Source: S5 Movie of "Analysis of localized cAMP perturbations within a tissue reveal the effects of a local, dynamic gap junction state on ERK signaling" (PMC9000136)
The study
The authors use light to raise cAMP in chosen cells of a cultured MDCK (dog kidney) epithelial monolayer, and study signalling in those cells and their neighbours. "Emitter" cells carry bPAC, an enzyme that makes cAMP under blue light; "receiver" cells lack it.

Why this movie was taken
It tests a few emitters among receivers that overexpress connexin-43 tagged with GFP at its N-terminus. This forms gap junctions that cannot open, which reduces coupling between cells. Top: greyscale widefield fluorescence with a number on each tracked nucleus, white for emitters (e.g. 24, 46) and yellow for receivers. The channel is not stated; it is probably the ERK reporter ERK-KTR, which moves into the nucleus when ERK activity falls, but connexin-GFP cannot be excluded. Bottom: blue-light input (0 to 1, full amplitude), on at about 40-80 and 120-160 min. The axis runs from 0 to about 199 min over 200 frames, so about 1 min per frame. No scale bar.

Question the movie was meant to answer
When a few emitters are stimulated, does anything change in the emitters or surrounding receivers over time, and if so, what, when and where?

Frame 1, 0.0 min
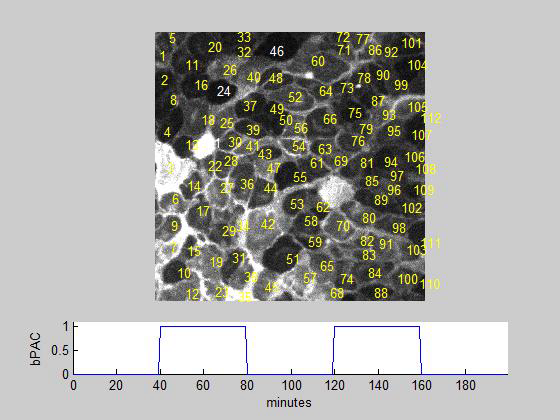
This is a confluent kidney epithelium in which a few emitters sit among many receivers. Blue light makes bPAC convert ATP to cAMP inside emitters only. In other cells cAMP passes through open connexin-43 gap junctions (PMC7866863), and it acts through effectors such as PKA and Epac, which can raise or lower ERK activity; in MDCK, forskolin raises PKA activity and lowers ERK phosphorylation (PMC10772552). Here the receivers overexpress a connexin-43 whose channels cannot open, so the experiment asks whether an emitter's response stays private. Secreted signals could still connect the cells: MDCK cells can activate PKA in neighbours with prostaglandin E2 (PMC10945702).

The light is off. Emitters 24 and 46 are dark throughout, with no nuclear outline, so they probably express little reporter. Two far brighter cells, 67 beside receiver 62 and one between 13 and 18, carry white numbers half hidden by their own signal, so they are emitters too. In 67 the nucleus is as bright as the cytoplasm, so if this is ERK-KTR, ERK may be low there.

Receivers such as 37, 51 and 55 are dark across most of the cell, which says little about ERK. The bright borders near 9 and 29 are missing in companion movies without this connexin, so they are probably connexin-GFP showing in this channel.

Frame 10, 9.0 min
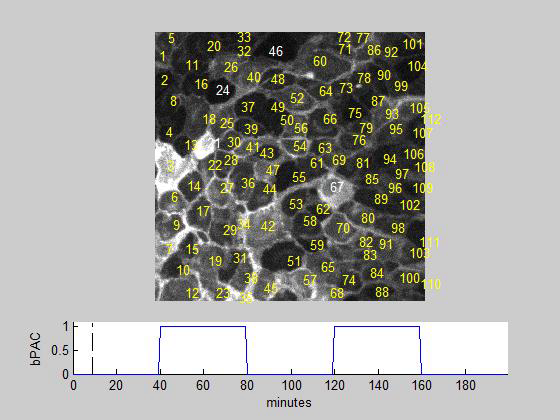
The emitters are not at a steady baseline: with the light off, emitter 67 empties its nucleus. Its nuclear signal falls from level with the cytoplasm at 0-2 min to about 0.6 of it by 8-9 min, leaving a grey nucleus inside a bright rim. If this is ERK-KTR, ERK is switching on and exporting the reporter. The other bright emitter, between 13 and 18 (probably 21), also starts to show a greyer interior by about 8 min.

The receivers show no shared change in nucleus relative to surroundings, so bleaching or focus would not explain this. Emitters in companion movies of the same experiment also begin with filled nuclei and empty in the dark. A likely reason is that handling or focusing light drove bPAC before recording, so cAMP is now falling, but nothing here shows that exposure.

The cell near 21 also changes from rounded to angular, extending toward 3, probably through ordinary spreading or junction remodelling.

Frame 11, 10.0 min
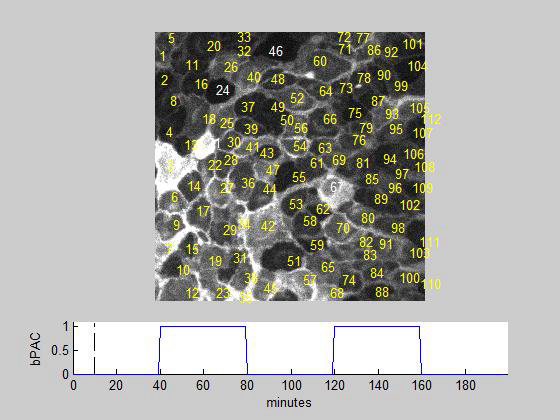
The monolayer is in the dark, 30 min before the first light pulse, and no cell clearly changes its signalling state in this minute. Emitter 67 keeps the grey nucleus it has just gained, at about 0.6 of its cytoplasm, so if this is ERK-KTR, ERK is now active there and reporter export is nearly finished. The other bright emitter, between 13 and 18, keeps a faintly greyer interior.

Signal rises together in cells across the field, from the bright cell 3 to the borders around 9 and 34, too uniformly and abruptly for new protein synthesis; a shift in focus, illumination or display scaling is more likely. The rebound leaves 67's ratio of nucleus to cytoplasm almost unchanged, so its earlier emptying was not simply fading. Emitters 24 and 46 remain dark throughout and unreadable.

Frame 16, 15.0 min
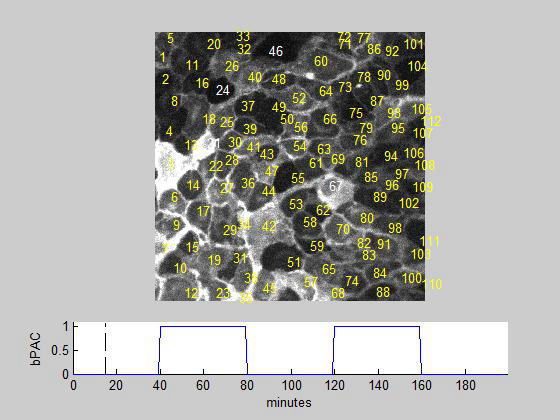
Both bright emitters finish emptying their nuclei while bPAC is idle. In emitter 67 the grey nucleus settles at slightly more than half the cytoplasmic brightness by about 12-14 min, bordered by a bright crescent of cytoplasm. The neighbour of 3 now shows its white number, confirming emitter 21, and a speckled grey nucleus deepens inside its saturated cytoplasm from about 13 min. If this is ERK-KTR, ERK is becoming active in both cells and exporting the reporter, 21 apparently a few minutes later because saturation hides its early change.

Overall brightness is the same at 10 and 15 min, so dimming is a poor explanation. The first light pulse has not come, so this is not a response to it; falling cAMP after light exposure before recording is a plausible guess, and spontaneous ERK changes are another.

Receivers show no matching change, with no sign of a wave passing between neighbours.

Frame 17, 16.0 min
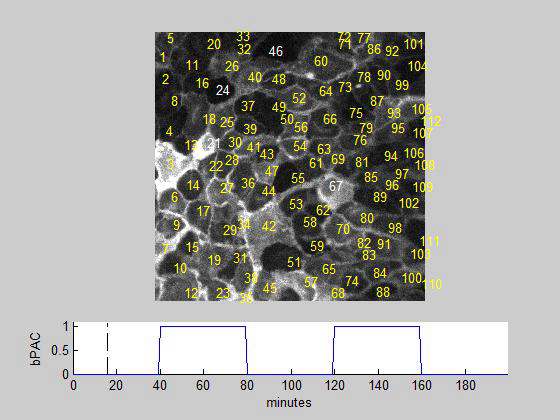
The monolayer stays in the dark, with bPAC idle for another 24 min or so, and no receiver visibly changes its signalling state in this minute.

Signal drops together in emitters, receivers and cell borders. Cells with separate ERK states would hardly lose reporter in unison within a minute, so this is probably the reverse of the earlier field-wide brightening, in focus, illumination or display scaling.

With less saturation, emitter 21 shows a grey, rounded nucleus clearly inside brighter cytoplasm, which fits reporter exclusion and active ERK. The field-wide dimming unmasks it, so I would not read this single step as extra export. Emitter 67 keeps its greyer nucleus and cytoplasmic crescent at an unchanged ratio, so its emptying has levelled off and it now has a stable baseline.

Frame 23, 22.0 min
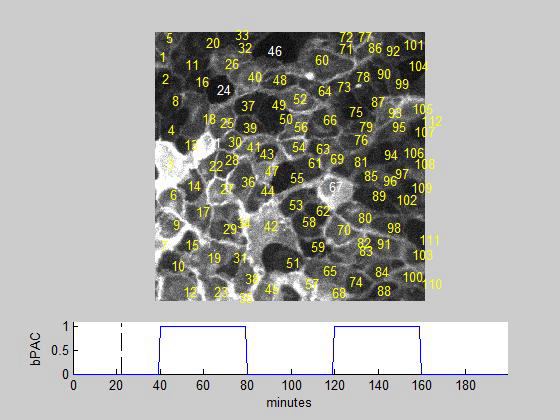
The monolayer is at rest, with bPAC idle about 18 min before the first pulse, and I see no convincing change in signalling in any one cell or group of neighbours.

Signal climbs again over several minutes in cytoplasm and along the borders around 27, 34 and 9, as well as in emitters, and the shared rise again suggests focus, illumination or display scaling. Emitter 21 becomes more saturated, but its grey, speckled nucleus remains visible inside the bright cytoplasm. In emitter 67, the rounded grey nucleus stays distinct from brighter cytoplasm throughout, at about 0.55 of its brightness. Both fit steady reporter exclusion and active ERK, if this is ERK-KTR, with no new pulse.

Receiver 51's darkness fills most of the space between brighter 42 and 45, so low reporter expression may explain it as well as active ERK does. The same holds for dark receivers 37 and 55.

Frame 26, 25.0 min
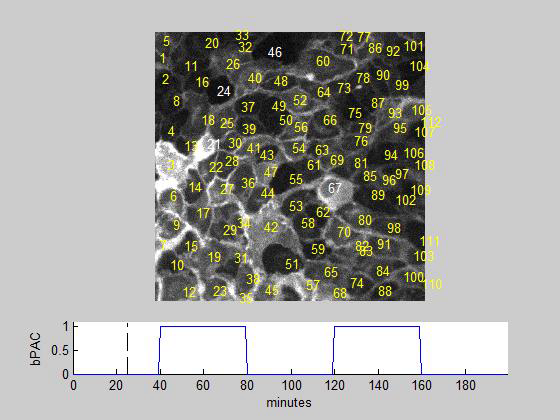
The monolayer is still resting, with bPAC idle and the first pulse about 15 min away, and no cell or group of neighbours convincingly changes its signalling state. If this is ERK-KTR, no wave of reporter entry or exit passes between neighbours. Receivers 37 and 55 stay dark beside greyer cells, which may reflect expression more than ERK.

Signal falls in emitters, receivers and borders together, repeating the earlier field-wide swings, so it is probably not a loss of reporter or a shared drop in ERK activity. Emitters 67 and 21 both keep a greyer, rounded nucleus against brighter cytoplasm throughout the dimming, which still fits steady basal ERK activity. The cell outlines around 27, 29 and 54 also keep their arrangement, so the epithelium is not visibly exchanging neighbours. This gives a quiet baseline for judging the coming pulse, best read from nucleus against cytoplasm within each cell rather than from total brightness.

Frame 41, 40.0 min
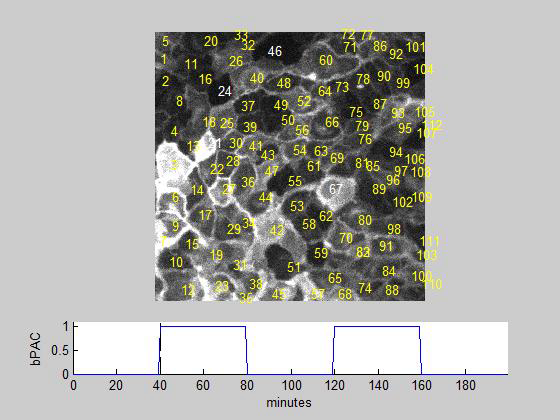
The light has only just come on, so bPAC should be starting to make cAMP in the emitters. PKA or Epac would still need to change ERK activity, and the reporter would need to move, so this is effectively the last baseline frame.

The monolayer is quiet in signalling but not in shape. Receiver 42 narrows toward 44 and gradually spreads around the dark area of 51, which shrinks and becomes irregular. Receiver 27 becomes more compact inside its bright border, and emitter 21 draws into a narrower contact with 3. These gradual changes probably reflect crawling and junctional tension in a confluent sheet, though tilt or focus could contribute, and they started before the light.

Emitter 67 becomes more angular but keeps a greyer nucleus, about 0.6 as bright as its cytoplasm, and emitter 21 also keeps a clear grey nucleus, both still consistent with ERK being active. Two emitters therefore have a readable baseline. Receivers 37 and 55 stay dark. Later shape changes alone will be weak evidence of a cAMP response.

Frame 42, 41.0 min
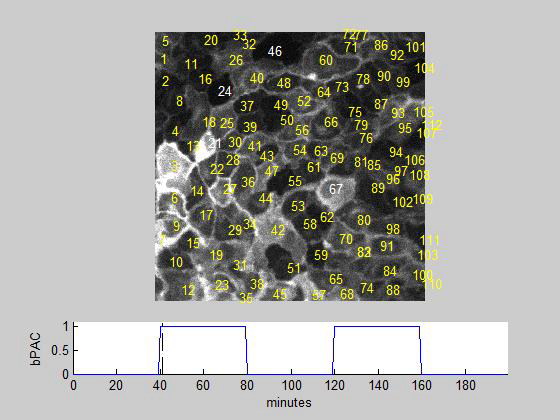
One minute into the pulse, bPAC is probably already raising cAMP in the emitters, since it is known to respond to blue light within seconds. No ERK response is convincing yet, which is unsurprising: cAMP must act through PKA or Epac, ERK activity must change, and ERK-KTR, if that is the signal, needs several minutes to redistribute.

Emitters and distant receivers dim together, including 3, 27 and 42, so this is probably another field-wide swing in focus, illumination or scaling; a cAMP response should start in emitters. Emitter 21 keeps its grey, rounded nucleus, slightly easier to see as saturation eases. Emitter 67 keeps a greyer nucleus inside brighter cytoplasm, and its slightly clearer outline is within earlier variation. Both still fit active ERK, with no reporter visibly entering the nucleus. Receivers touching 67, such as 53 and 62, show no separate change, so nothing yet tests whether the signal spreads.

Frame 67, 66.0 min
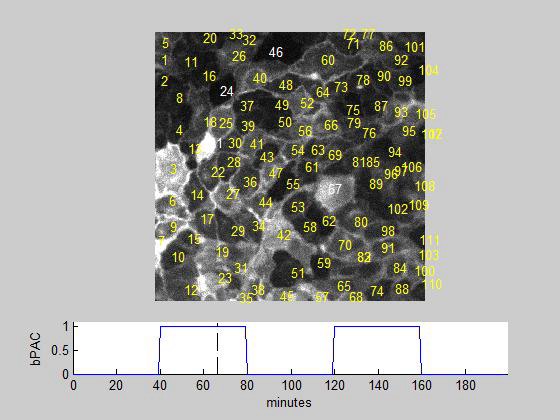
The first light response comes in two emitters. Emitter 67's nucleus rises from about 0.6 of the cytoplasm at light-on to level with it by 44 min and about 1.2-1.3 times as bright by 46-56 min, and stays at least as bright through 66 min. Emitter 21 loses its grey nucleus between 42 and 44 min, into saturation that lasts through 66 min. If this is ERK-KTR, reporter entered both nuclei because ERK activity fell within minutes of bPAC making cAMP. PKA inhibiting Raf-1 is a plausible route: in MDCK, forskolin raises PKA activity and lowers Raf-1 and ERK phosphorylation (PMC10772552). Nuclear filling also favours ERK-KTR over connexin-GFP in these cells. Emitters 24 and 46 remain too dark to judge.

Receivers show no matching step: most near 67, such as 53 and 55, stay dark. Receiver 22, beside 21, gains a slightly paler centre, but so gradually, and starting before the light, that I would not tie it to the pulse. So far the response appears private, consistent with restricted coupling. Many receivers show no nuclear outline, though, so a weak response could be missed. Receiver 27 enlarges and 42 keeps reshaping, probably continuing the earlier sheet remodelling.

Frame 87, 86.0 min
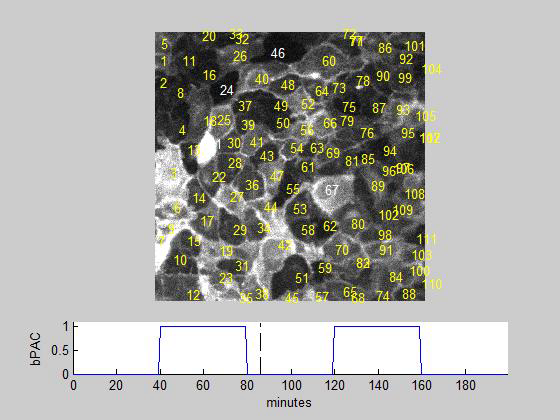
Emitter 67 stays in its stimulated state to the end of the pulse, then begins to recover once the light goes off. Its nucleus remains about 1.2-1.4 times as bright as the cytoplasm through 80 min, so if this is ERK-KTR, ERK stays low for as long as bPAC is driven. No late adaptation is visible, although saturation in the first 10-15 min of the pulse could hide an early overshoot. The ratio falls to about 1.15 by 82 min and 0.9 by 86 min, when a greyer, rounded nucleus is outlined again. Phosphodiesterases are probably clearing cAMP, letting ERK recover and export the reporter. The field brightens again at 86 min, but brightening alone would not explain the return of the pre-light pattern. This reversal strengthens the case for a real light response.

Receivers 53, 55 and 62, close to 67, keep dark interiors through light-off, so no spread is visible. Receiver 42 develops a sharply outlined grey oval beside 51, emerging gradually before light-off and away from 67, so it probably reflects local reshaping or overlap. Emitter 21 becomes more compact and its nucleus is still hidden by saturation, and 24 and 46 remain unreadable.

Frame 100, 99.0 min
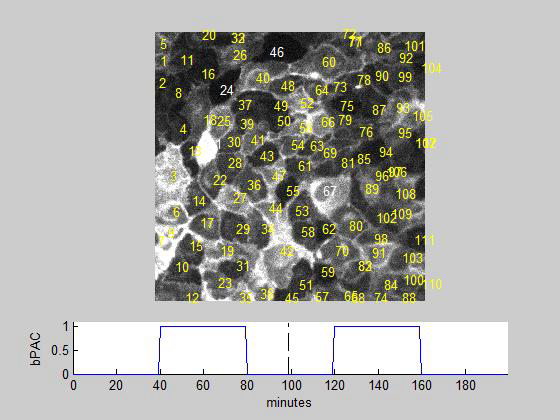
Emitter 67 empties its nucleus to a new plateau with bPAC idle. The nucleus falls to about 0.8 of the cytoplasmic brightness by 88-90 min, is clearly outlined, and then changes little through 99 min. If this is ERK-KTR, ERK has switched back on and exported reporter within about 10 min of light-off. That delay probably combines cAMP breakdown by phosphodiesterases, release of the block on ERK, and nuclear export; in beta cells, cAMP has dropped significantly 12 min after bPAC illumination ends (PMC5571193). The nucleus stays brighter than before the pulse, when it was about 0.55-0.6 of the cytoplasm, so recovery looks incomplete rather than a rebound. Residual cAMP could explain that, but so could a change in cell shape.

Receivers 53, 55 and 62 keep dark interiors, so they show neither a response nor a recovery. Receiver 42 keeps reshaping: bright material beside it reaches toward 70 from about 92 min, while dark 51 narrows. This happens in the dark and probably reflects crawling and junction remodelling. Emitter 21's nucleus is still hidden by saturation.

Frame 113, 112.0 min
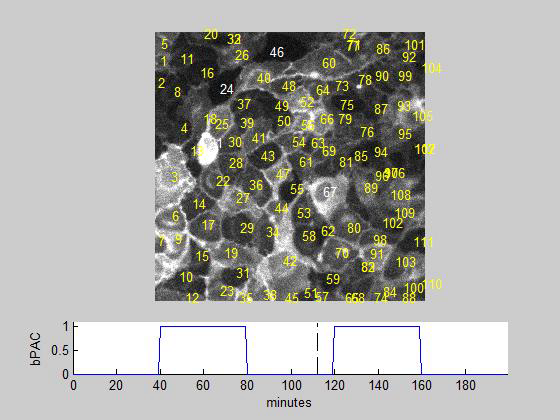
Emitter 21 now recovers too: a speckled grey nucleus reappears inside its saturated cytoplasm from about 104-108 min and is visible at 112 min, some 25-30 min after light-off. The field was brightening when this began, so general dimming would not explain it. If this is ERK-KTR, reporter is leaving this nucleus as ERK recovers. Its apparent lag behind 67 is unreliable, because saturation hides export until the nucleus drops far enough.

Emitter 67 keeps a sharply outlined grey nucleus, at about 0.75-0.8 of its cytoplasm. ERK therefore seems to have settled, though with somewhat more nuclear reporter than before the first pulse. Both emitters give a readable baseline for the second pulse, 8 min away. Receivers 53, 55 and 62 stay dark, so no delayed response is visible.

The sheet also keeps moving: the grey region at receiver 42 widens from an oval to a broad, angular patch, while the dark space of 51 is squeezed aside. It is now larger than neighbouring nuclei, so it is probably a spreading cell body rather than a nucleus gaining reporter. Crawling or overlap could drive this, and with the light off a cAMP response is unlikely.

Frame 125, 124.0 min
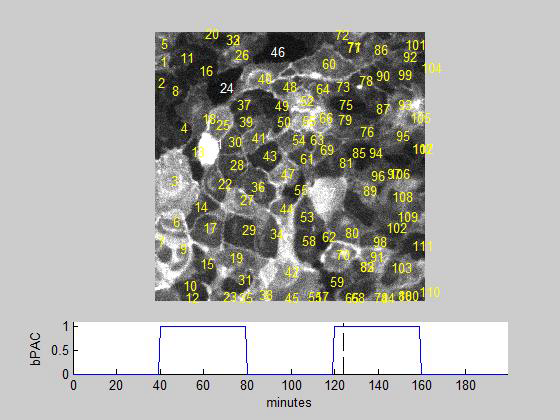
The second pulse reproduces the first response in both readable emitters. Emitter 67's grey nucleus stays at about 0.8 of its cytoplasm through light-on at 120 min, is still visible at 122 min, and by 124 min matches the cytoplasm. Emitter 21's speckled grey nucleus, clear from 113 to 122 min, vanishes into saturation at 123 min. If this is ERK-KTR, renewed cAMP has lowered ERK activity and reporter has entered both nuclei within about 3-4 min, a delay like that of the first pulse. The first pulse and recovery therefore left the pathway responsive, with no obvious desensitisation. Brightness also rises across the field, but that alone would not erase a nucleus relative to its own cytoplasm in 67.

Receivers 53, 55 and 62 keep darker interiors, so the response still looks private, though this is too early to exclude a delayed spread.

A bright border grows around receiver 70 from about 116 min, and cells around 42 and 51 shift toward the field edge. Both changes begin before the light, so they probably reflect ongoing sheet remodelling.

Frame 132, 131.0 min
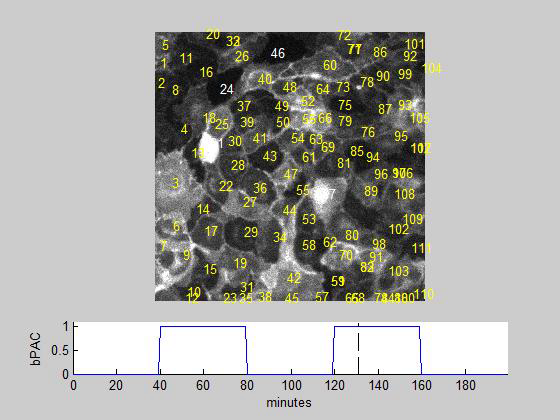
Reporter keeps accumulating in the nucleus of emitter 67 after the second light-on. From level with the cytoplasm at 124 min, a brighter, rounded nucleus appears by about 126 min, is distinct by 128 min, and stands about 1.3 times above the cytoplasm at 131 min. The field dims over these minutes, so general brightening cannot explain it. If this is ERK-KTR, bPAC-made cAMP is still holding ERK low 11 min into the pulse, and unphosphorylated reporter is building up in the nucleus as import outpaces export. The ratio is about the same as that reached 10-20 min into the first pulse, so this response is similar in size, not clearly stronger.

Receivers 53, 55 and 62 show no matching nuclear filling, so the response still appears private to the emitters. Limited gap-junction coupling fits, but so does a cAMP rise too small to affect ERK in neighbours. Emitter 21's nucleus stays hidden in saturation, as expected if it is still filled, and 24 and 46 are too dark to judge.

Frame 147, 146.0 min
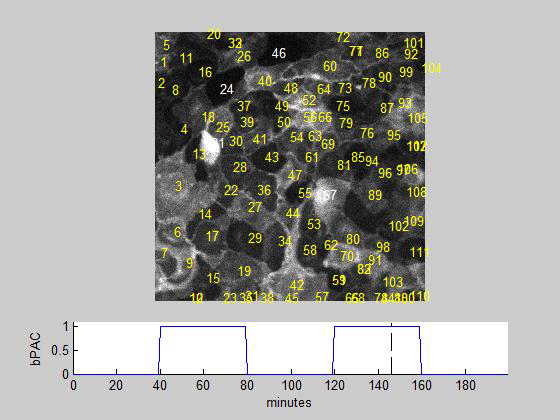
Emitter 67 holds its stimulated state. Its nucleus remains bright, and its ratio to the cytoplasm drifts up from about 1.3 to 1.5 by 146 min as the cytoplasm dims. If this is ERK-KTR, ERK is still low 26 min into the pulse, with no sign of reporter leaving the nucleus or of adaptation, although near-saturation early in the pulse could hide a modest overshoot. The edge of the nucleus looks softer by 144-146 min, but the whole field is near its dimmest then, so this is better explained by brightness or focus than by recovery. The dimming cytoplasm may reflect flattening as well as reporter moving into the nucleus.

Receivers 53, 55 and 62 still show no nuclear filling, which makes a delayed spread less likely. Receiver 29, away from 67, keeps a faint greyer core in its dark interior; this is probably local variation or overlap.

Emitter 21 narrows into a tapered shape toward 18 while still saturated, and 42, 19 and 53 shift gradually together, suggesting continued sheet movement.

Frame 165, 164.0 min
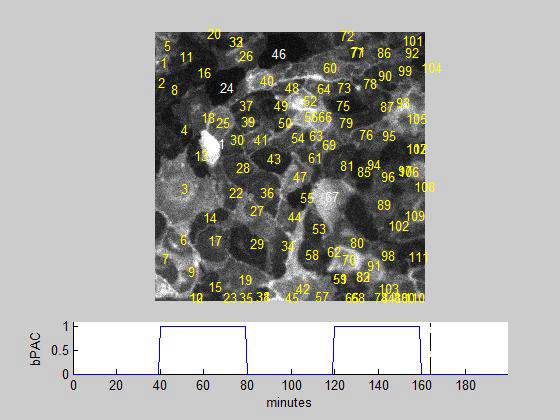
Emitter 67 holds its cAMP response to the end of the second pulse and starts to lose it once the light goes off. Its nucleus stays about 1.4-1.5 times as bright as the cytoplasm until about 162 min, then falls quickly to about 1.2 and merges into an almost evenly grey cell by 164 min. The field does not dim to match, so if this is ERK-KTR, reporter is probably leaving the nucleus as phosphodiesterases clear cAMP and ERK recovers. No grey nucleus has reappeared, so recovery is incomplete 4 min after light-off.

Receivers 53, 55 and 62 keep dark interiors through the whole pulse, so no spread is visible. Receiver 29 keeps its faint core with no clear change at light-off. Emitter 21's nucleus stays hidden in saturation.

Emitter 67 tapers toward 53 as neighbours 53, 55 and 89 shift the same way, probably through continued sheet movement.

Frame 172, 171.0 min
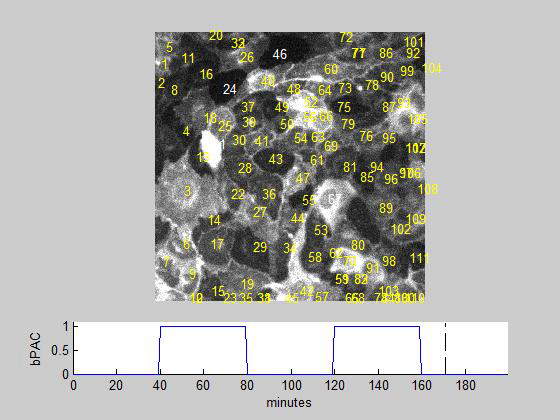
Emitter 67 empties its nucleus again after the second pulse, so the response has now reversed twice. The cell is still evenly grey at 164-165 min. A nuclear outline emerges at about 166 min, and by 168 min a greyer, rounded nucleus sits inside brighter cytoplasm, becoming sharper by 171 min. If this is ERK-KTR, ERK has recovered and is driving reporter export within about 6-11 min of light-off, a course similar to the first recovery. Phosphodiesterases are probably clearing cAMP and relieving the block on ERK. Brightness rises across the field and probably exaggerates the late contrast, but the nucleus is falling behind its own cytoplasm, which general brightening would not explain.

Receivers 53 and 55 stay dark, with no matching change. Receiver 3, near emitter 21, keeps a rounded centre slightly brighter than its surroundings. That centre does not empty after light-off, so it gives no sign of following the light. Emitter 21 itself remains saturated.

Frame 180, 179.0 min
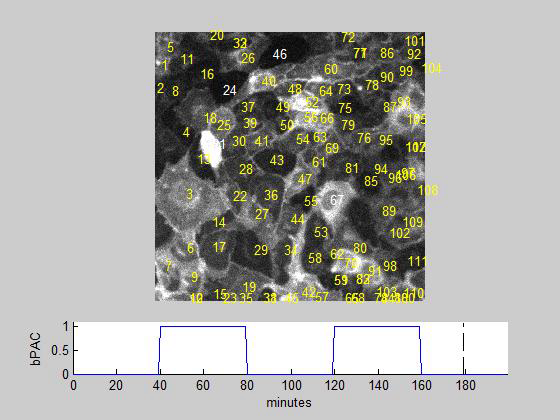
Emitter 67 has settled back into its unstimulated state, 11 to 19 min after the second pulse. Its grey, rounded nucleus stays outlined by brighter cytoplasm throughout, with little further emptying. The field dims toward 179 min, yet the pattern persists, so the contrast I thought might be exaggerated by brightening at 171 min is probably real. If this is ERK-KTR, most recovery was complete by about 171 min, and ERK is now steadily keeping reporter out of the nucleus, with cAMP presumably near baseline.

Receivers 53 and 55 keep dark interiors beside it, so no delayed response to the second pulse appears. Receiver 3, beside emitter 21, keeps its slightly brighter centre almost 20 min after light-off. Its failure to follow 67's recovery argues against a cAMP response passed from 21, and suggests a different basal ERK state or simply a thicker cell centre. Emitter 21 remains saturated, and 24 and 46 too dark to judge.

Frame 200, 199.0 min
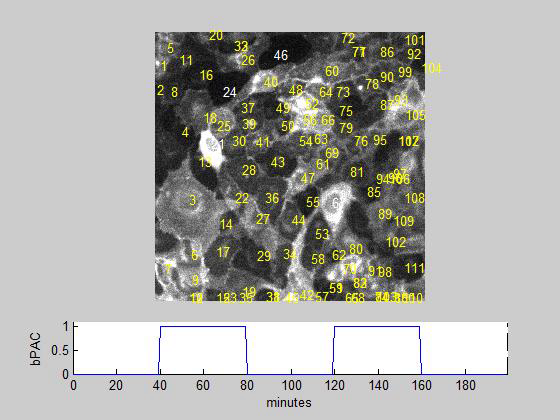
The monolayer ends at rest, 39 min after the second pulse, and emitter 21 completes its second recovery. A grey, speckled nucleus returns inside its saturated cytoplasm from about 184-189 min and is clear by 199 min, as it did after the first pulse. If this is ERK-KTR, reporter has left the nucleus again as ERK recovers, so 21 has filled and emptied with both pulses. Saturation hides when export began, so its lag behind 67 is not a measured delay. As 67 does not dim, general dimming is a poor explanation.

Emitter 67 keeps a sharply outlined grey nucleus, at about 0.7-0.9 of its cytoplasm, as the cell tapers toward 53. ERK therefore seems to stay active, with no further rise.

Receiver 3's bright centre evens out, leaving a thin rim around it. That slightly weakens my argument from its failure to recover, though focus or shape could explain so late a change. Receivers 53 and 55 stay dark, so neither pulse visibly spread from 67. The bright strip near 34 narrows, probably through continued remodelling.

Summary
In this epithelium, blue light makes bPAC raise cAMP in emitters only. If the signal is ERK-KTR, as nuclear filling and emptying suggest, reporter enters the nucleus when ERK activity falls. Emitters 67 and 21 start with filled nuclei and empty them in the first 10-16 min of darkness, then hold grey nuclei, fitting active ERK. After light-on at 40 min both nuclei fill within about 4 min, and 67 stays filled through the pulse. Emitter 67 empties again to a plateau by about 88-90 min; 21's nucleus, hidden by saturation, reappears from about 104-112 min. The second pulse, at 120 min, repeats this: filling by 123-124 min, then a grey nucleus in 67 by 168-171 min and in 21 by about 189 min. PKA inhibiting Raf-1 is a plausible route, as forskolin lowers ERK phosphorylation in MDCK (PMC10772552), and phosphodiesterases probably allow recovery. Receivers showed no matching nuclear filling, so the response looked private. Meanwhile the sheet kept remodelling, starting before any light.

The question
Partly answered. Emitters 67 and 21 respond to both pulses and recover after each: compare 67's grey nucleus at 22 min, its bright nucleus at 131 min and the grey one at 199 min, and 21's grey nucleus at 41 and 112 min with its loss at 66 and 124 min. In 67 the nucleus rises from about 0.6 to 1.3 of the cytoplasm in the first pulse and from about 0.8 to 1.4 in the second. Emitters 24 and 46 are too dark to read. No receiver that could be followed filled and emptied its nucleus with both pulses; on average receivers did not change. However, many receivers are dim and show no nuclear outline, and bright connexin-GFP borders probably add to the signal, so weak responses could be missed. In a companion movie without this blocked connexin, receiver 37 touching an emitter and receiver 36 near several did fill their nuclei in the first pulse and empty afterwards. That contrast fits restricted coupling, but the two movies also differ in reporter brightness and emitter layout, so it does not prove that the blocked channels kept the signal private.

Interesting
1. Emitter 67 does not return fully to its starting state: its nucleus sat at about 0.55-0.6 of the cytoplasm before the first pulse but about 0.75-0.85 after each. The step in each pulse is about equal, so the second response looks offset rather than stronger. Residual cAMP or feedback could hold ERK slightly lower, or the cell simply changed shape. The difference is clear, but its cause is uncertain. Repeated pulses with a nuclear marker and a cAMP sensor would separate these.

2. Both bright emitters empty filled nuclei before any light pulse, while receivers do not, and emitters in companion movies do the same. Light exposure before recording may have driven bPAC. I am fairly confident of the emptying, less of its cause. Preparing cells under red light would test it.

3. A bright cluster near 52, 56 and 66, far from emitter 67, is visible by 86 min and brightens steadily to about twice the field average by 164-199 min, while receiver 3 spreads and dims. Cells may be crowding in one place and flattening in another as the sheet flows. The change is clear, its cause uncertain, and no light link is shown. Membrane and nuclear labels in confocal stacks, with and without myosin inhibition, could test crowding and tension.

